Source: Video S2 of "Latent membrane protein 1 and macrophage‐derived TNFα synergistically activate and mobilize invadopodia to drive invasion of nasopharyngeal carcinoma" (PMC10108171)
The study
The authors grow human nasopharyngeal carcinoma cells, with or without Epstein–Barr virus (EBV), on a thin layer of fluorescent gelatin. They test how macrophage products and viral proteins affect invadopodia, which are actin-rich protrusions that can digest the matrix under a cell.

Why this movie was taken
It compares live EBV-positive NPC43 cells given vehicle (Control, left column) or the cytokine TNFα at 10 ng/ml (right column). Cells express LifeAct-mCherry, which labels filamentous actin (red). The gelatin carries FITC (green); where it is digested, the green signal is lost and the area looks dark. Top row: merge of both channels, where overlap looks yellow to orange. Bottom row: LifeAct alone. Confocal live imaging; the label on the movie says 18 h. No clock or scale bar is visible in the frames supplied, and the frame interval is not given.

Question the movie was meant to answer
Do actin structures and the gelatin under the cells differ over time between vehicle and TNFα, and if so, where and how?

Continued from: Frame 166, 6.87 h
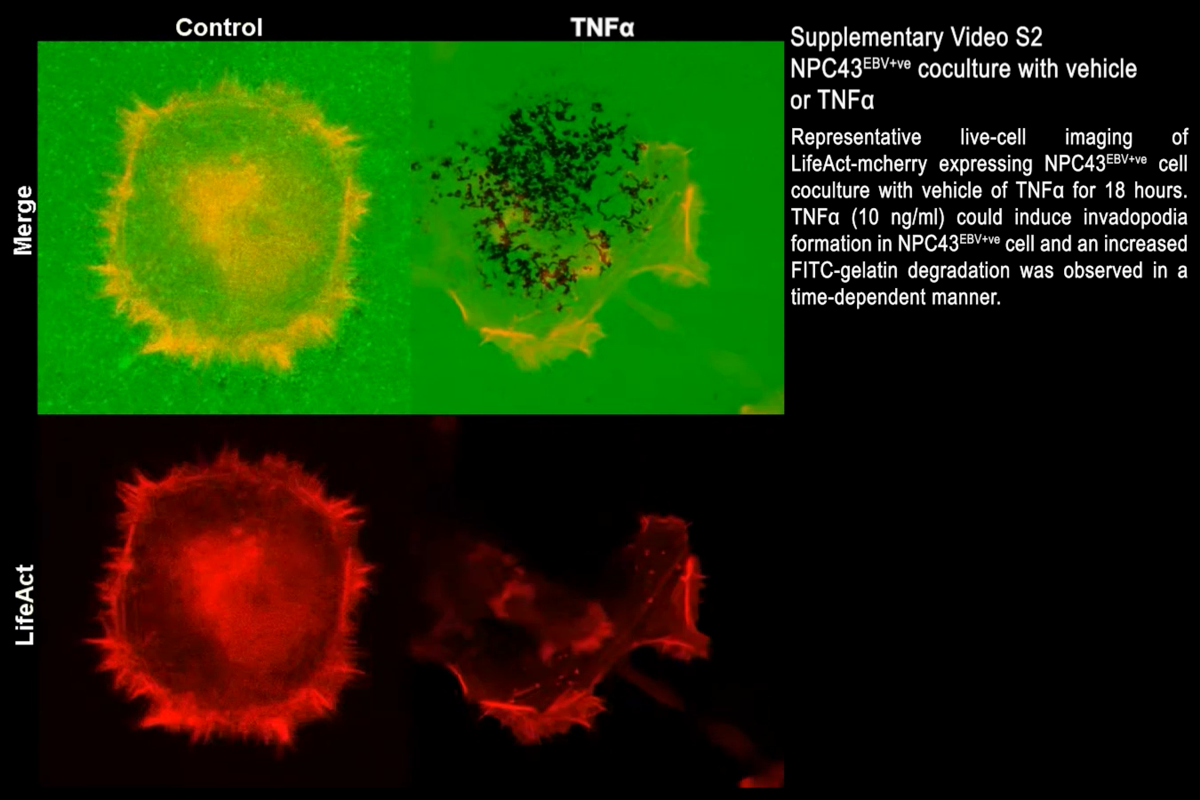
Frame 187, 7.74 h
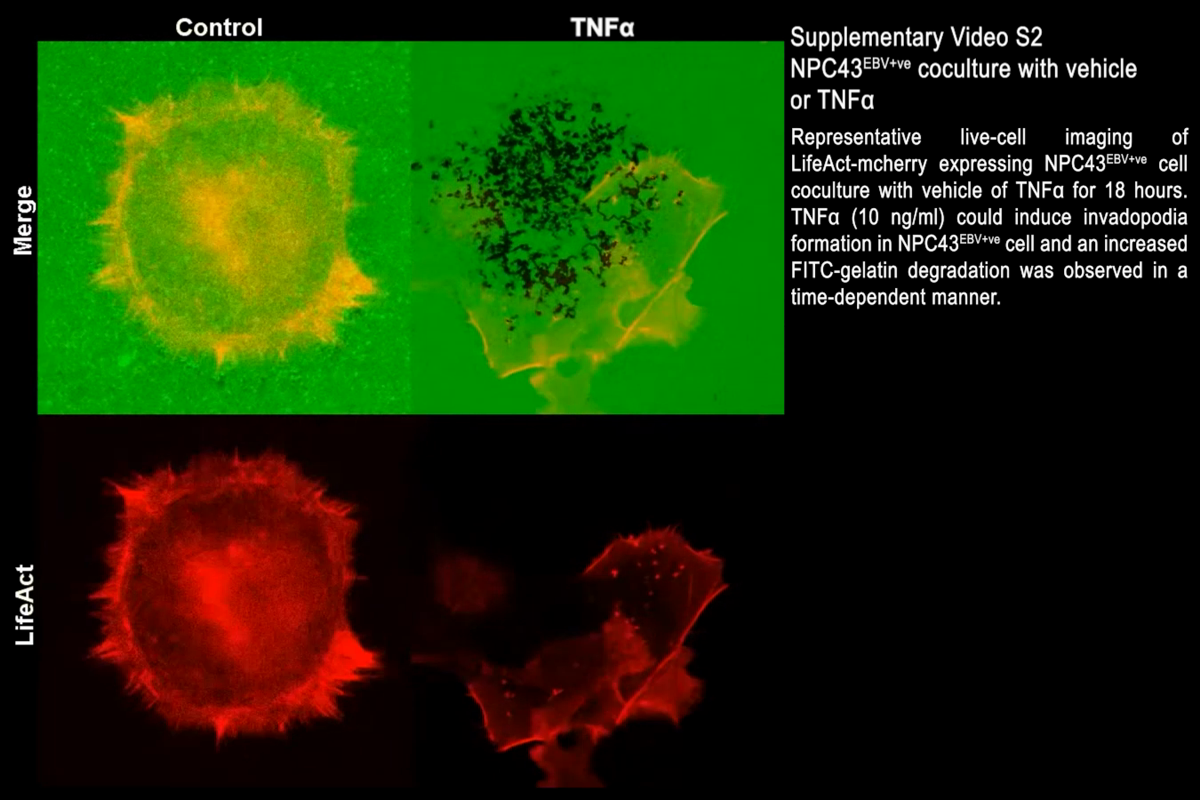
The TNFα cell reunites its two lobes and keeps digesting beneath them. The upper lobe swings inward between 7.16 and 7.45 h, spreading back over the hole field's near edge as its puncta become brighter and clearer. Small holes and short tracks open near these puncta, at the waist and in the lower lobe, where other puncta sit, so invadopodia are now active along most of the inner side of the cell.

The short bundles and concave waist give way to one long bundle along the outer edge, presumably carrying tension across both lobes. By 7.74 h a dim lamella lies beyond it, either this cell's protrusion or a neighbour's, and a dim cell from below has reached the lower edge.

The ruffled sheet loses its distinct front and becomes a diffuse sheet between the lobes. Across the old holes, a rounded, dim body appears and briefly carries its own ruffled edges between 7.03 and 7.28 h. It looks like the central part of a separate, weakly labelled cell, so a second cell does occupy the hole field. Whether the sheet belongs to it remains open.

The vehicle cell builds a temporary spiky corner, then a larger one lower on the same flank, without evident holes.

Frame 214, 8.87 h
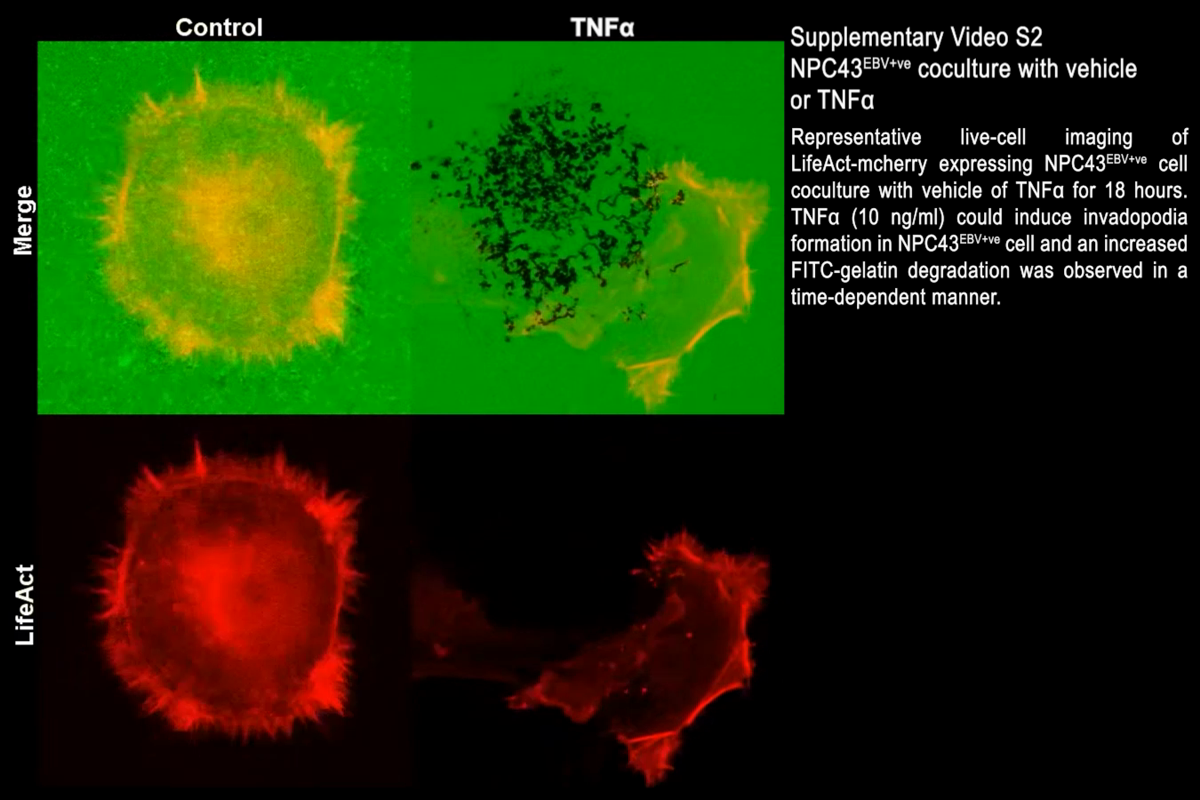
The TNFα cell shifts into a crescent and pushes its outer side away from the old holes. Between 7.91 and 8.33 h its straight outer bundle gives way to a broad, actin-rich arc, consistent with Rac/Arp2/3 protrusion. By 8.87 h the arc has broken into concave, bundled segments between spiky corners, suggesting renewed myosin tension between adhesions. The lower cell withdraws by 8.50 h.

The lower hole-side lobe shrinks to a puncta-bearing remnant on a thin strand by 8.33 h. Beside it, the ruffled sheet regains a distinct front and joins a dim band crossing to the far side of the holes, where the rounded dim cell sits. This strengthens my incoming-cell reading, though a stretched part of the featured cell remains possible.

Digestion slows to roughly half its earlier rate as puncta become scarce; upper-lobe puncta persist until about 8.67 h, then become sparse, consistent with core turnover. Small holes and short tracks still appear beneath the crescent's inner side, and one isolated track starts farther out on intact gelatin, with a core at its leading tip.

The vehicle cell absorbs its large corner and becomes squarer, still without evident holes.

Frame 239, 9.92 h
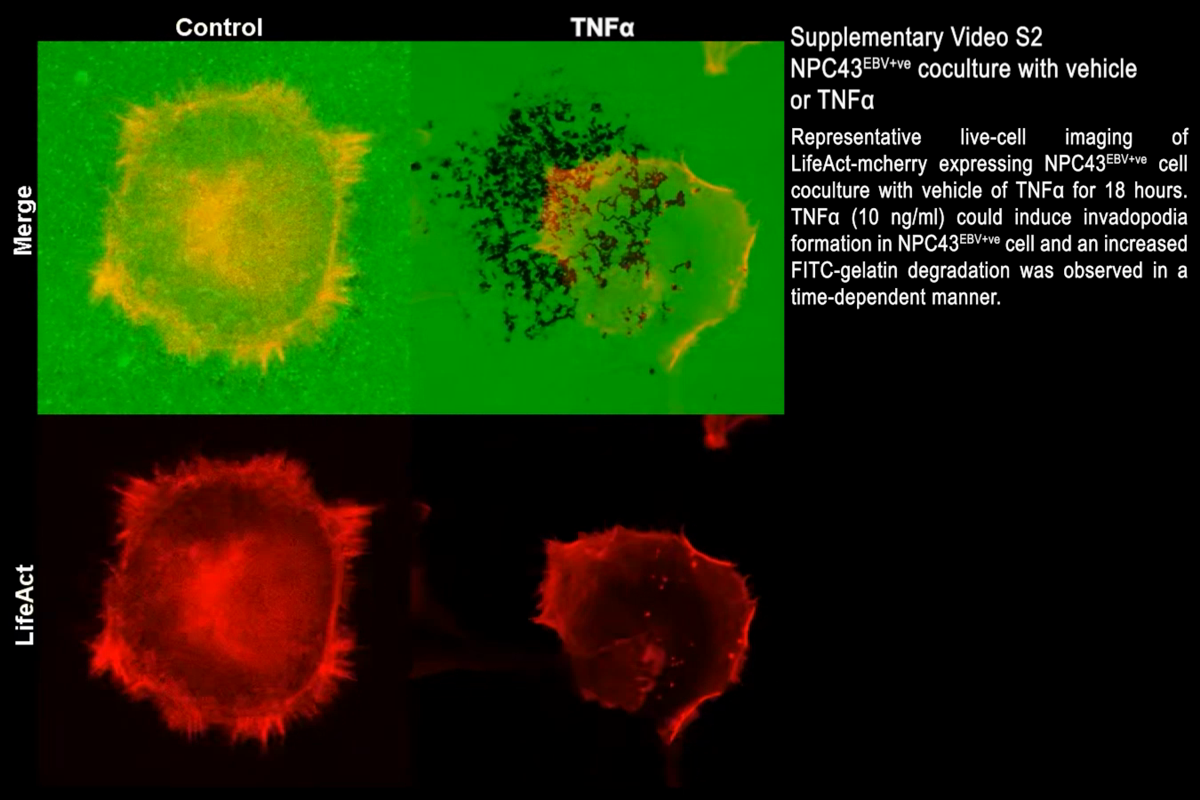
The TNFα cell returns to its digested patch, turning its crescent into a compact, rounded body. Its upper lobe pushes inward slowly at first, then advances rapidly between 9.42 and 9.75 h as a broad, spiky front, probably Rac/Arp2/3-driven, closing the concave gap. The lower sheet draws in and by 9.92 h lies within this outline, leaving wavy actin ridges. That favours a stretched part of the same cell over my incoming-cell reading, although overlap with the dim cell across the holes remains possible.

The broad lower corner narrows to a tapered tip, suggesting that adhesions there were released. Another cell briefly appears below at 9.75 h, and a faint strand remains.

Digestion advances slowly: most of the re-covered holes were already there, though tracks beneath the inner side look slightly more connected. New digestion is mainly separate from the old field. The isolated track in the outer body thickens beside its core, and from about 9.4 h other small holes open next to individual puncta nearby. Reoccupying the patch has not yet brought a clear burst of proteolysis, while cores on intact gelatin are already functional.

The vehicle cell regroups its rim spikes into corners, still without evident holes.

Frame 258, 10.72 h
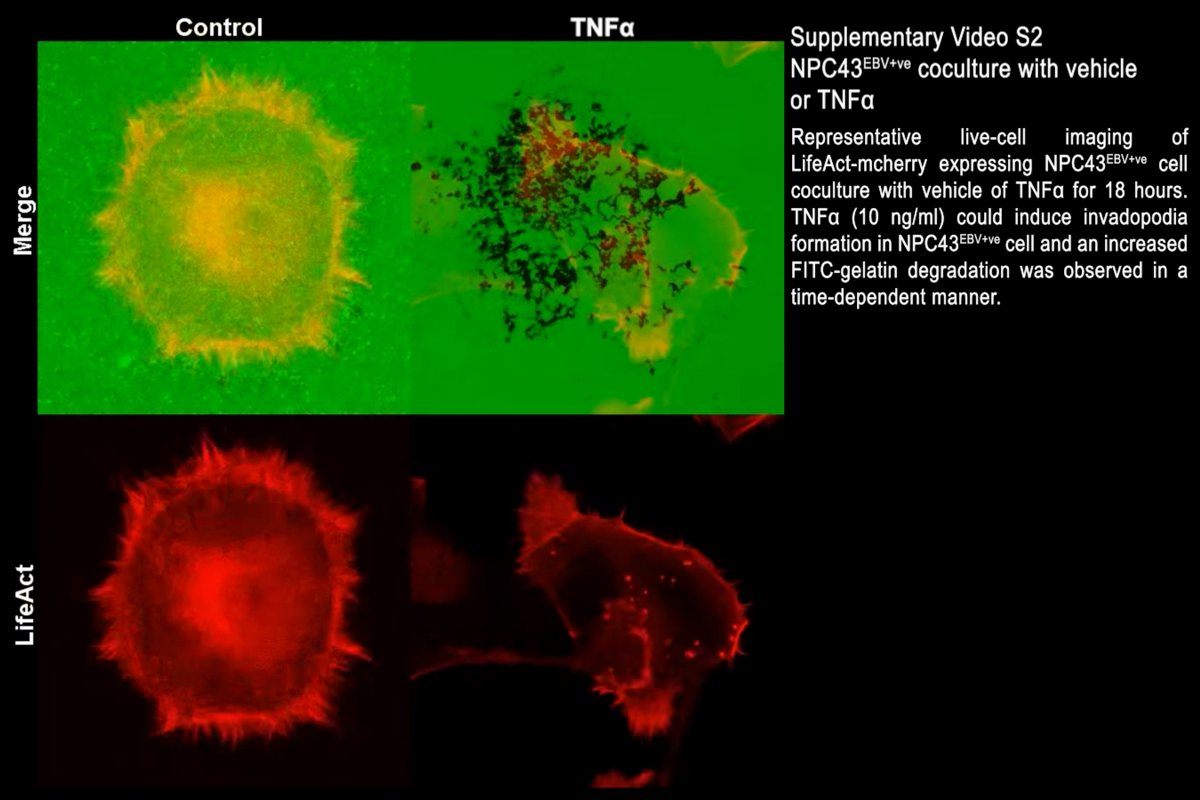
The TNFα cell redirects its protrusion up through the old hole field. Its hole-side front stretches into a pointed lobe by 10.34 h, then a strong bundle, probably myosin-tensed, straightens its upper edge. From 10.59 h a spiky sheet breaks out beyond this bundle and by 10.72 h covers dense holes while the point draws back, consistent with renewed Rac/Arp2/3-driven protrusion over gelatin already digested.

The lower sheet ruffles strongly from 10.17 h and advances downward by 10.72 h, now joined to a clear strand crossing from the far side of the holes. This reverses my 9.92 h preference: an overlapping second cell is again more likely, so holes here cannot be assigned to one cell.

LifeAct puncta become clearer beside this sheet and along the outer edge, and digestion picks up with them. Short tracks cut in from the outer margin from about 10.1 h, each next to a bright core at the rim, and those in the outer body lengthen and branch. The cell has therefore opened a second, peripheral digestion zone on fresh gelatin while its front explores the old one.

The vehicle cell redistributes its spikes and flattens its lower margin, still without evident holes.

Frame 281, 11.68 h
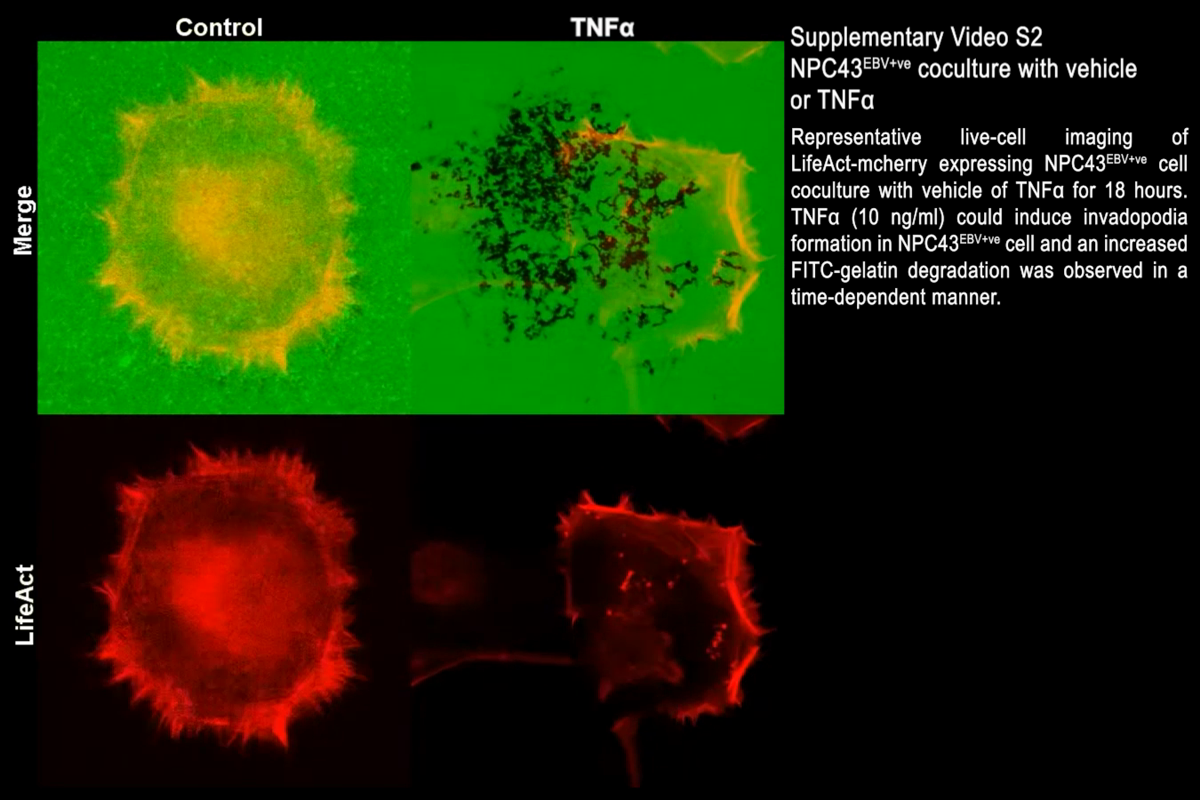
The TNFα cell expands its peripheral digestion zone. The few short tracks at its outer margin lengthen and multiply into a set of roughly parallel, curved lines, while a persistent group of LifeAct puncta sits at their inner ends as the rim moves outward. The cores therefore appear to drift inward, away from the advancing edge, and leave digested gelatin behind them. Other short tracks emerge farther in, close to where puncta sat at 10.72 h. This match supports functional invadopodia at both sites.

The protrusion over the old holes collapses by 10.88 h as the lower edge spreads and meets the cell below. That contact thins to a strand by 11.18 h and parts by 11.51 h, leaving a tapered process. From 11.18 h a lobe breaks past the upper outer bundle, which fades inside the cell, while a concave edge bundle forms by 11.68 h, probably as myosin tension rebuilds between new adhesions.

The dim sheet loses its bright front but keeps its far-side strand and separates from the crescent's lower rim, further favouring a second cell.

The vehicle cell regroups its spikes, without evident holes.

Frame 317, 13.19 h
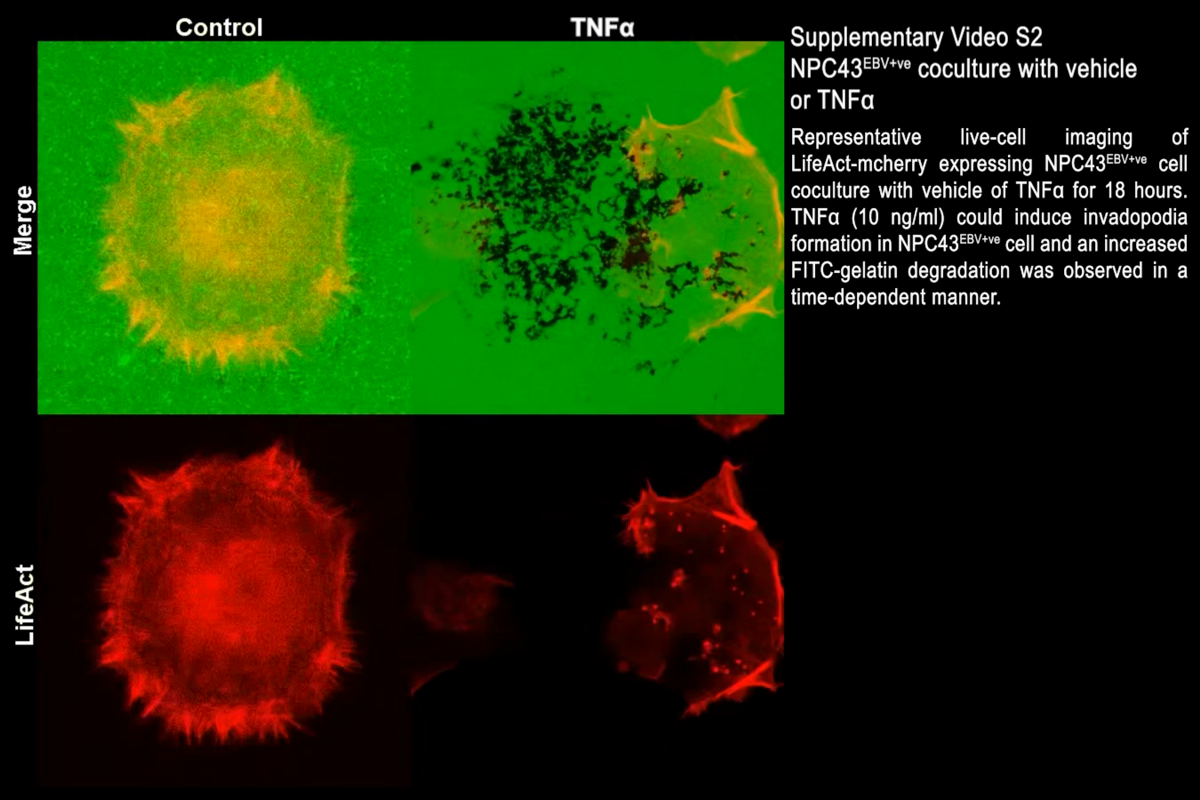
The TNFα cell shifts outward, off much of the old hole field, while assembling invadopodia-like cores across its body. LifeAct puncta increase from 12.43 h and by 13.19 h spread from the upper lobe to the outer margin. A dense actin patch near the lower margin at 12.43 h resolves into separate puncta, probably as branched actin reorganises into cores. Tracks beside these puncta thicken, and small new holes appear beneath the newly covered body, so digestion is following the cell, although many cores still lie over intact gelatin. At the cell's inner side, near the dim sheet, holes fuse into the first small patch with almost no fluorescent gelatin left, showing that repeated visits can clear a site completely.

A strong bundle braces the upper edge at 12.18 h before protrusions push beyond it, ending in a taut, pointed corner. The hole-side corner withdraws meanwhile, probably as rear adhesions release.

The far-side strand parts by 12.18 h, yet the dim sheet stays with the crescent. That weakens my second-cell reading without excluding an overlapping cell.

The vehicle cell keeps its central actin mass as its rim spikes regroup, still without evident holes.

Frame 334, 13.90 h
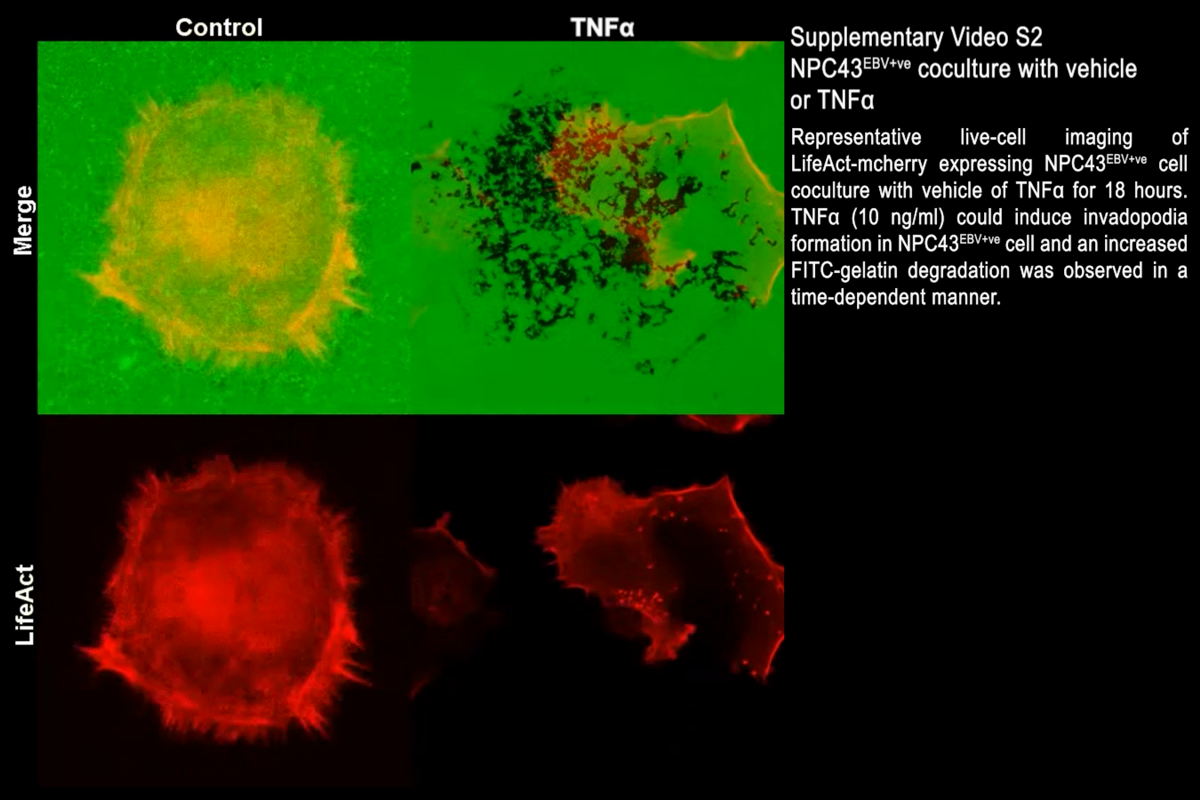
The TNFα cell reverses its outward shift and re-covers the old hole field, while cores in its outer body shrink or disassemble. From 13.44 h a lobe bursts from the dim sheet, merges with the hole-side corner by 13.52 h and fans out behind a spiky front, probably through Rac/Arp2/3-driven branching. The sheet and crescent now advance as one continuous actin surface, so a single cell again looks more likely than two. The lower corner meanwhile loses its bundle and draws back, perhaps freeing membrane and actin for the new front.

LifeAct puncta become smaller and sparser across the outer body, but cluster at the fan's trailing base by 13.90 h, over gelatin already digested. A few more short tracks mark the outer body where puncta were abundant at 13.19 h, suggesting that some of those cores became proteolytic. The fan itself mostly covers old holes.

The vehicle cell draws rim spikes into a pointed lower corner, still without evident holes.

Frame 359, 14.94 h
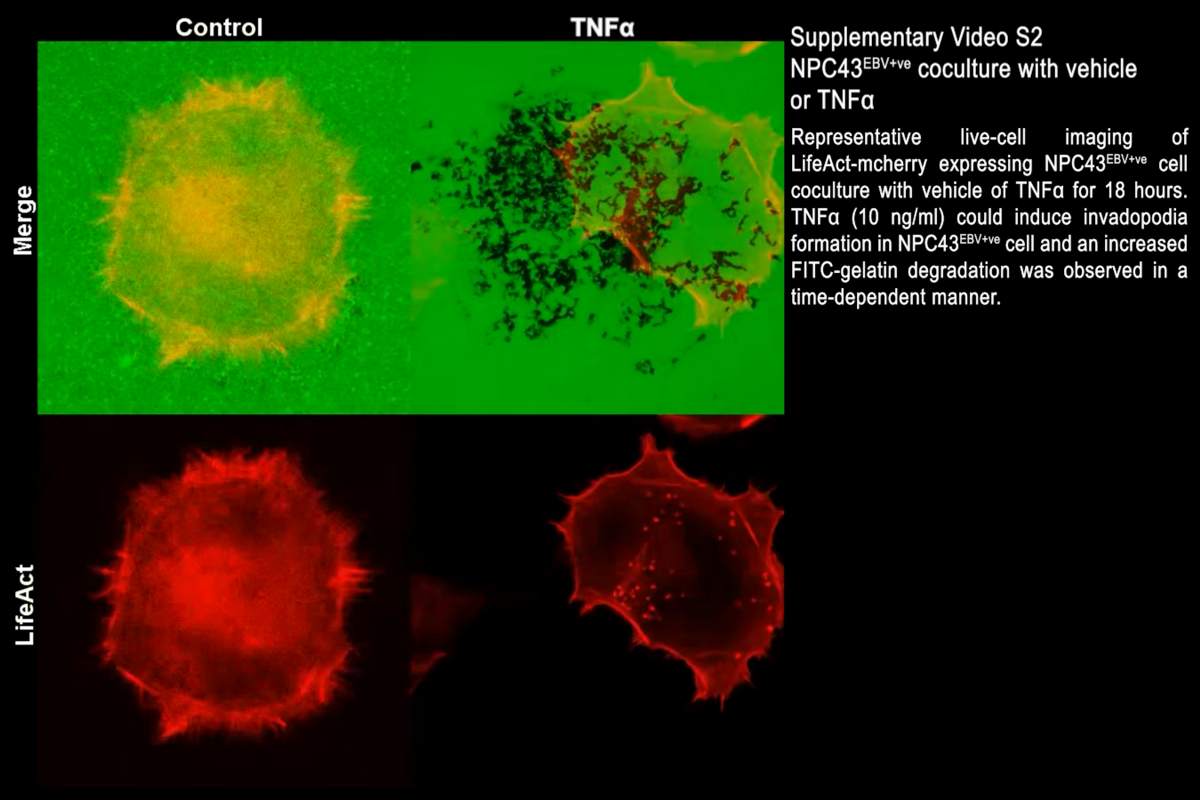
The TNFα cell consolidates its fan and outer body into one rounded, polygonal cell. The gap between them closes by 14.44 h behind a straight lower bundle, and by 14.94 h a continuous actin rim of concave arcs between spiky corners encloses both. This makes a single cell the stronger reading, though it cannot settle the earlier overlap. The arcs probably carry myosin tension between adhesions.

The upper edge first tightens into a strong bundle, then small spikes appear beyond it at 14.44 h and a lobe breaks out by 14.61 h. As the lobe broadens, the bundle is left inside and fades, again suggesting that Rac/Arp2/3-driven protrusion overcomes local tension. A lower corner follows from 14.78 h.

Digestion accelerates as the cell settles. LifeAct puncta persist over the digested centre and outer body, and hole area beneath gelatin the cell keeps covered grows by more than a quarter in an hour. The gain is largest around the lower-central cluster, where holes join into a broad, almost fully cleared patch, with smaller tracks in the upper and outer body. The new upper lobe has neither clear puncta nor holes, so protrusion precedes any invadopodia there.

The vehicle cell moves its pointed corner along its rim, without evident holes.

